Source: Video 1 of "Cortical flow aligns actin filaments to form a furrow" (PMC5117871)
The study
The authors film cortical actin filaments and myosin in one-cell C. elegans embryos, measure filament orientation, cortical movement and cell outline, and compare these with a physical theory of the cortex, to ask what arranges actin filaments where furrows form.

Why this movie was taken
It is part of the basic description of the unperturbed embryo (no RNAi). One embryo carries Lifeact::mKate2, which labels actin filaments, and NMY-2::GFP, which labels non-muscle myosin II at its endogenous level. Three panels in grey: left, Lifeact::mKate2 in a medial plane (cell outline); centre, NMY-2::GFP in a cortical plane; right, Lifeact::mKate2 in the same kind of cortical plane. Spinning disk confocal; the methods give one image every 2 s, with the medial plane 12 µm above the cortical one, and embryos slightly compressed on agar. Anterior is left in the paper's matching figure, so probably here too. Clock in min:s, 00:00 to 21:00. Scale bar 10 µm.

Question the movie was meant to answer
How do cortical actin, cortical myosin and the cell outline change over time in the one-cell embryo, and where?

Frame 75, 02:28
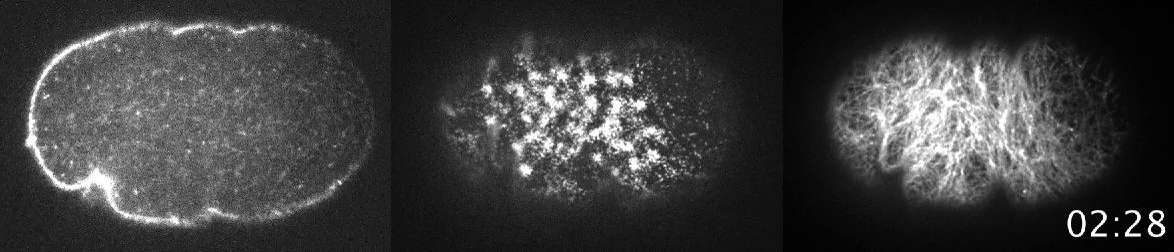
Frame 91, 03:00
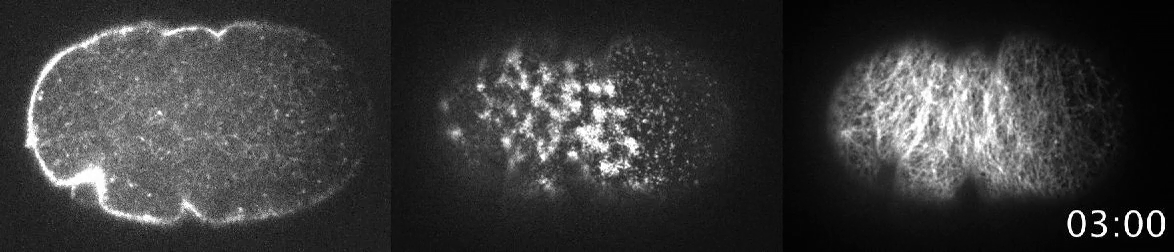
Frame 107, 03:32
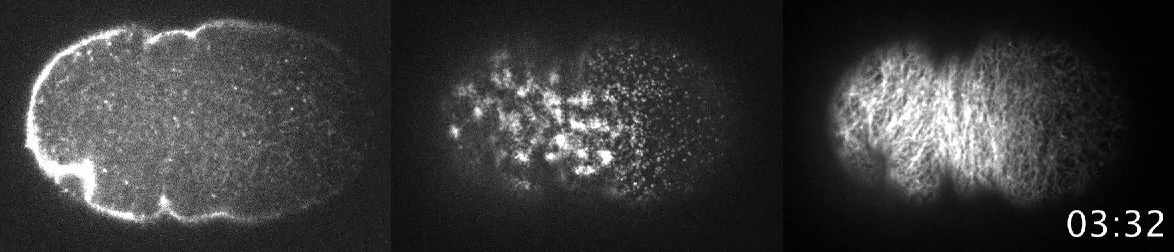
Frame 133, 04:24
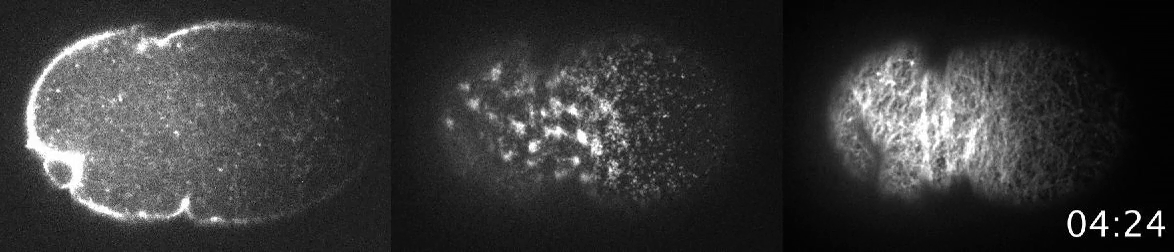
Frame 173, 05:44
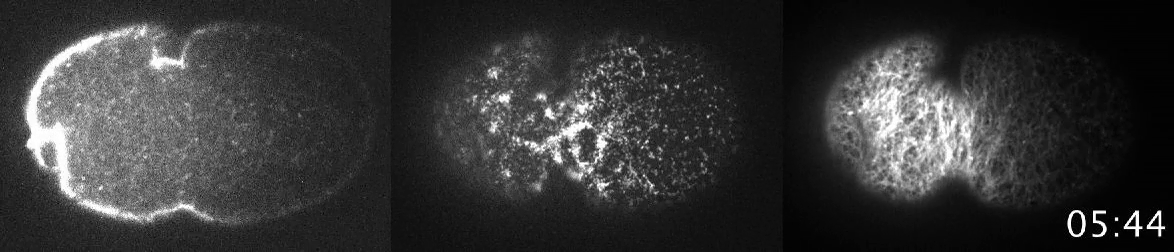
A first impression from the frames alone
Pseudocleavage folds are carried anteriorly, flatten and are replaced from behind, so the furrow acts as a standing zone. Seen: the ingression at 03:00–03:36 moves anteriorly and fades while a second one forms behind it, sharpens by 04:12–04:24, moves anteriorly in turn, and is joined by another at about 05:24. Inference: the furrow at this stage is not one persistent material structure. It may be a fixed zone of compression near the domain boundary through which cortex passes, with each fold relaxing once it leaves. A single furrow with smooth alignment would not predict successive folds, so the spacing and lifetime of folds could report cortical stiffness and turnover time.

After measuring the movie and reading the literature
Travelling folds settle into a near-standing furrow
In one-cell worm embryos, surface folds travel towards the front and settle or merge into a furrow that then almost stands still while cortex measured nearby keeps moving forward; on some flanks an early fold flattens and another forms behind it.

Not tested: no bleached mark shows cortex crossing the furrow, and no z-stack shows the folds in three dimensions. A compression peak fixed at the furrow was looked for and not found.

Before the zygote divides, it makes a temporary waist, the pseudocleavage furrow, while its actomyosin cortex flows anteriorly. The first reader saw a series of folds on one flank. The pixels agree. On the lower flank a first fold travels about 16 µm, is deepest at 188 s and is gone after 256 s. A second forms behind it, deepens at nearly the same place and slows. A small third fold merges with the second, and the joint ridge lasts until about 09:00. So there is one replacement and one merger.

This full replacement is clear on 2 of 6 flanks, in 2 of 3 embryos that make folds: this one and ani-1 RNAi (Video 6). Merging is also seen on this embryo's upper flank and in the side-initiated embryo (Video 4). nop-1 and mlc-4 RNAi embryos, without pseudocleavage, show no travelling folds.

Is the furrow a thing or a place? The late furrow behaves more like a place. On 5 of 5 flanks measured, in 3 of 3 embryos, it moves more slowly than cortex at the same axial level: for example 0.9 against 1.8 µm/min here, and 0.4 against 2.5 in Video 6. The excess is small in the main movie and depends there on where the velocity gradient is sampled. Cortex speed comes mainly from another plane.

The early folds are less clear. Four moving folds in the main movie travel within about 25–30% of cortical speed, but an older upper fold lags it, and the Video 6 folds outrun it by 1.4 to 2.2 times. They may be carried, may propagate, or both. Why a fold flattens is unknown: leaving a zone, turnover, or load passing to the next fold would look alike.

The paper plots the average: in Figure 2b ingression moves in from the posterior and then stands, anterior of compression, and its theory includes advection. Its individual profiles are time-averaged. Other papers say the furrow moves with the edge of the actomyosin cap or call it a pronounced ruffle. What I did not find in print is the succession and merging in single embryos, and furrow speed set against cortex speed. Bleached stripes behind the late furrow would decide: crossing supports a standing furrow; never crossing, a slowing fold.

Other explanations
(a) Furrow is material throughout and merely slows: about 25%. For: main-movie slip only about 3–4 µm, close to furrow width; medial-streak and PIV fields correlate only r=0.50, and streaks run 1.25x faster. Against: same sign on 5 of 5 flanks. All PIV is from the cortical plane, which may flow differently from the imaged flank; medial streaks were measured in one flank only.
(b) Folds are propagating shape changes rather than carried material, even early: about 30%. For: Video 6 folds 1.4–2.2 times faster than PIV. Against: main-movie streaks beside the folds run parallel to them.
(c) Ordinary anterior ruffles moving with the actomyosin cap, the furrow being the last and deepest at its edge: compatible with the main reading; plainest description.
(d) Load transfer: fold 1 shallows while fold 2 deepens (212–248 s). Not separable from zone exit; about equally likely as cause of flattening.
(e) One tilted furrow rotating through the plane: about 8%. Against: two folds coexist at frames 109–127 and paired notches occur in the cortical plane. Branching in 3D is not excluded.
(f) Drift, focus or display artefact: under 3%; folds move up to 16 µm within a steady outline.
Rivals overlap, so figures do not sum to 1.

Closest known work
Nearest: PMC5117871 (source, opened): mean ingression moves in then stands, anterior of compression, with advection in the theory. Left as new: single-embryo fold succession and merger, and direct comparison of furrow speed with cortical speed.
PMC6053242 (opened, passages): the furrow 'forms and moves with the edge of the actomyosin cap'; ruffles transient and shallower. Same travel; no succession or cortex passing the furrow.
PMC13630317 (opened, passages): furrow is a pronounced ruffle at the domain boundary. Same ruffle-furrow kinship; no replacement or slip in passages read.
PMC2323969 (opened, passages): contractions culminate in the furrow; no transport found.
PMC6063732 (not opened, abstract only): cortex compressed within the cytokinetic ring; different furrow.

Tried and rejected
Nearest-neighbour tracking was captured by dim-posterior noise and replaced by corridor tracking, whose paths were drawn from the kymograph. Posterior contour beyond about x=250 px was ignored. A compression peak fixed at the furrow was sought and not found. Exact early co-movement was tested in other movies and not upheld in Video 6. Numerical tracers gave a weak answer: one started 2 µm behind the furrow at 324 s ended ahead of it; those from 3.5 µm or more behind ended roughly level, slightly ahead, or (starting later) behind. Fold rate, spacing and turnover time not estimated: two or three folds per flank.

